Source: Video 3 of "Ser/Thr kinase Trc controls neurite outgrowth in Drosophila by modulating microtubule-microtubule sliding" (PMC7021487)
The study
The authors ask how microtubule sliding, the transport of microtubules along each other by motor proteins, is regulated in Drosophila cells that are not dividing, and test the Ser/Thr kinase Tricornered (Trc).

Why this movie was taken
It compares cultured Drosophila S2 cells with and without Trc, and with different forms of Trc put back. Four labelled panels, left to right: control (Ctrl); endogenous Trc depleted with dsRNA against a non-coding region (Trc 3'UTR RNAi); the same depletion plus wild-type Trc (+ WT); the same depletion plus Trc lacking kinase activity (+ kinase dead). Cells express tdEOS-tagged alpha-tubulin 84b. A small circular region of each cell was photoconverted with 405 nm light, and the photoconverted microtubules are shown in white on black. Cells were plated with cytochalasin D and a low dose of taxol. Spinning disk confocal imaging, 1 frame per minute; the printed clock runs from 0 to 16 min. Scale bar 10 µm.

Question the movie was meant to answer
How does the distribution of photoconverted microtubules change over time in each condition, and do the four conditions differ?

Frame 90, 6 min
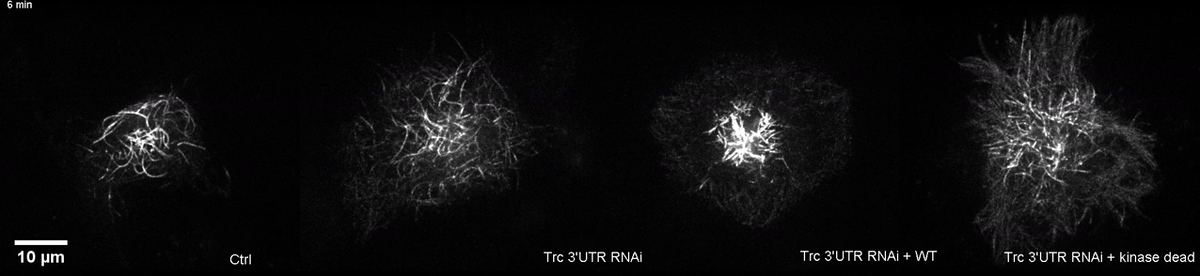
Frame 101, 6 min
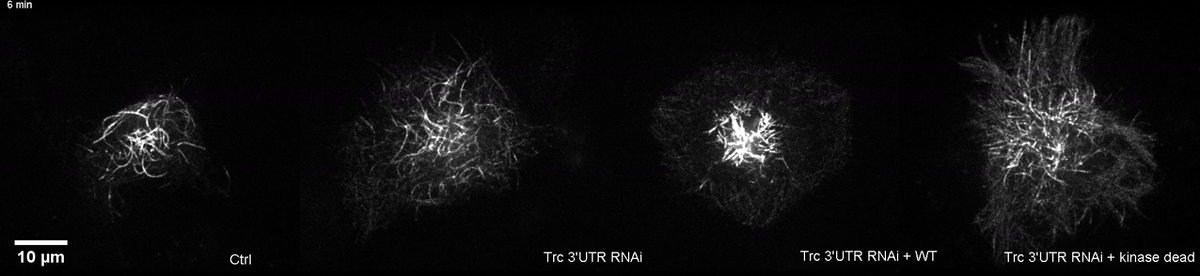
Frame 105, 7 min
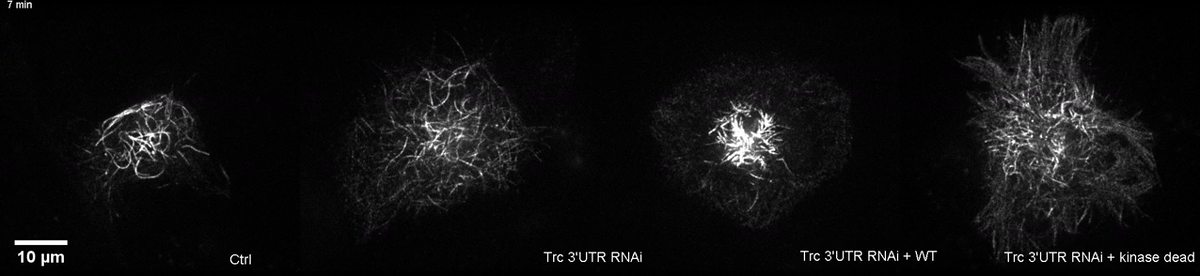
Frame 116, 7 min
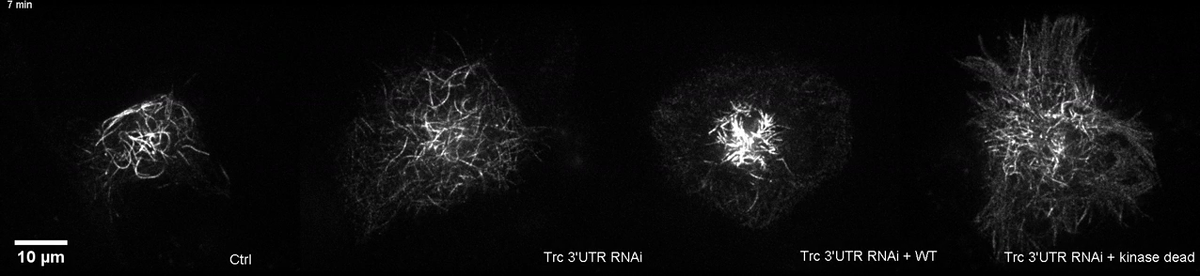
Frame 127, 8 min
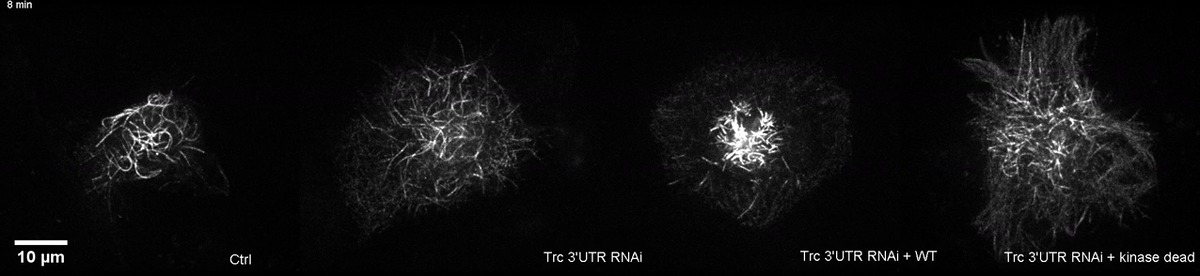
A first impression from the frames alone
A bright crossing point persists for minutes while the microtubules around it are replaced. Seen in the close-ups: from about 6 to 12 min a bright junction stays at nearly the same site at the lower-left rim of the core, shifting by only about 1 µm. Strands radiating from it change almost completely each minute. From 13 to 16 min a weaker junction lies 2-3 µm farther out and again holds its place; it may be the same structure displaced. The notes describe filaments that pause, but not a persistent node. Inference: a durable crosslink, an anchored minus-end cluster, or an organelle-bound anchor could act as a pivot for moving filaments. Interphase S2 cells are generally described as lacking a dominant centrosomal array, so a stable focus in a cell with strong sliding is unexpected. Chance overlap of strands in a still-dense region is the main alternative.

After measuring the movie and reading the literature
Bright microtubule spot holds still, then shifts
In one fly cell where microtubules were sliding vigorously, a bright spot stayed within about 1 µm for 6 minutes and a weaker one then held 2 µm away, which is more likely a short bundle on a lasting track than a hub, although nothing in the movie shows what held it.

What holds the spot cannot be tested here: the movie has no polarity marker, no anchor marker, no z-stack and one image per minute. What follows concerns one event in one cell.

The bright point is real. The file has 17 distinct images. In all seven from 6 to 12 min a spot on the lower left of the former core wanders with an RMS of 0.47 µm, and from 8 min it is the brightest maximum in the cell. Rotating each image independently never gave an equally persistent bright site in 60 trials, clearly for 8-12 min (1.00 against at most 0.74) but barely for 6-12 min (0.88 against at most 0.87), in windows chosen after seeing the spot. A weaker spot 2.1 µm farther out holds in all four images from 13 to 16 min, but chance cannot be excluded there.

The claim that strands are replaced splits in two. Around the first spot the angular pattern correlates 0.54-0.82 between successive images, ordinary for bright points in this cell (median 0.64). Around the second it falls to 0.36, 0.18 and 0.09, so there the strands do change while the place holds. That favours a pivot, as does its convergence score at the 99th percentile of the core, but it rests on four images.

I still prefer a short bundle parked on a persistent strand. The strand stays near one line from 8 to 16 min. The first spot is elongated, stretches along the strand at 12 min, and a spot reappears farther along it at 13 min. Against this, its axis matches the strand closely in only 3 of 6 measurable images, and not at 15-16 min. That the two spots are one object is inference.

Persistent bright sites are common: all four cells of this movie have them, as do 13 of 17 cells in five other movies, controls included. The Trc-depleted cell is not enriched. The tracker misses some foci, so these counts are not a genotype comparison.

A better-looking focus is in 1 of 17 other cells: in a Fry RNAi cell many strands fan from one point, clearly at 8-12 min. It was found by eye.

The source paper measures only converted polymer outside the zone, and Figure 2A shows this cell at 0 and 16 min. It does not report the spot. The nearest paper I opened already proposes that kinesin-1 crosslinks parallel microtubules without moving them and shows static minus-end clusters at S2 process tips. Only the interior position and the minute-by-minute record are left as new, so I score it low.

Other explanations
1. Chance overlap: about 15% overall. For the first spot the rotation nulls speak against it, but only narrowly for the full 6-12 min window, with post hoc windows; rotation also breaks up filaments that simply stand still, so static overlap is not excluded. The second spot cannot be distinguished from chance.

2. Anchored minus ends or a small organising centre acting as a pivot: about 20%. For: strands meet at 9-10 min; the second spot holds while angular correlation falls to 0.36-0.09, and its strand convergence is 1.96, 99th percentile of its core. Against: the first spot has ordinary turnover and convergence of 1.59, 90th percentile; the second is 4 images only, and the best site of other cells reaches 1.6-2.2.

3. Organelle or membrane anchor: about 5%. No marker, so untested.

4. Imaging artefact: about 5%. Repeated frames were removed and saturation is negligible. Stacking of filaments at different heights is not excluded.

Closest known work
Nearest opened: PMC4739764, same system. Its model says kinesin-1 slides antiparallel microtubules but crosslinks parallel ones with no net movement; it also shows CAMSAP3-marked minus-end clusters, static or pushing on the membrane, at S2 process tips in latrunculin B. Same: stationary crosslinked microtubules in a sliding network with actin removed. Different, and all that is left as new: one spot in the cell interior, without a polarity marker, followed minute by minute.

PMC7021487 (source, opened): proposes phosphorylated Pavarotti as crosslinking brake; reports no spot or lifetime.

PMC4838857 (opened): Pavarotti alone or with Tumbleweed bundles microtubules in vitro; no interphase node.

PMC4943857 (abstract only): Patronin/Shot cortical foci organise oocyte microtubules; different cell, cortical.

PMC9307276 (abstract only): pericentriolar material self-clusters into one organising centre in interphase cells lacking centrioles; not a sliding assay.

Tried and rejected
Radial-tensor aster score: failed its synthetic-aster control (peak off centre); values not used. Its replacement (after the failed run) peaked at the synthetic aster's centre (4.49 against a median of 0.91) but does not separate the visible Fry focus (2.07) from the best site of many other cells, so it only ranks sites within a cell.

Local-contrast persistence: for 6-12 min the node's minimum is 1.73 against 1.82 at the best sites of the same cell; for 8-12 min it ties for first (1.91), but control and +WT cells reach 2.20 and 2.36. Against the node being special.

Brightest-in-disk persistence: 0.88-1.00 in all 21 cells, mostly because dense core stays bright. Long-track counts depend on saturation and miss the Fry focus (0 tracks), so genotypes were not compared; the Trc cell is not enriched (2 long tracks against 7, 7, 4). Registration gave jitter up to about 3 px, mostly vertical; no drift correction was applied.

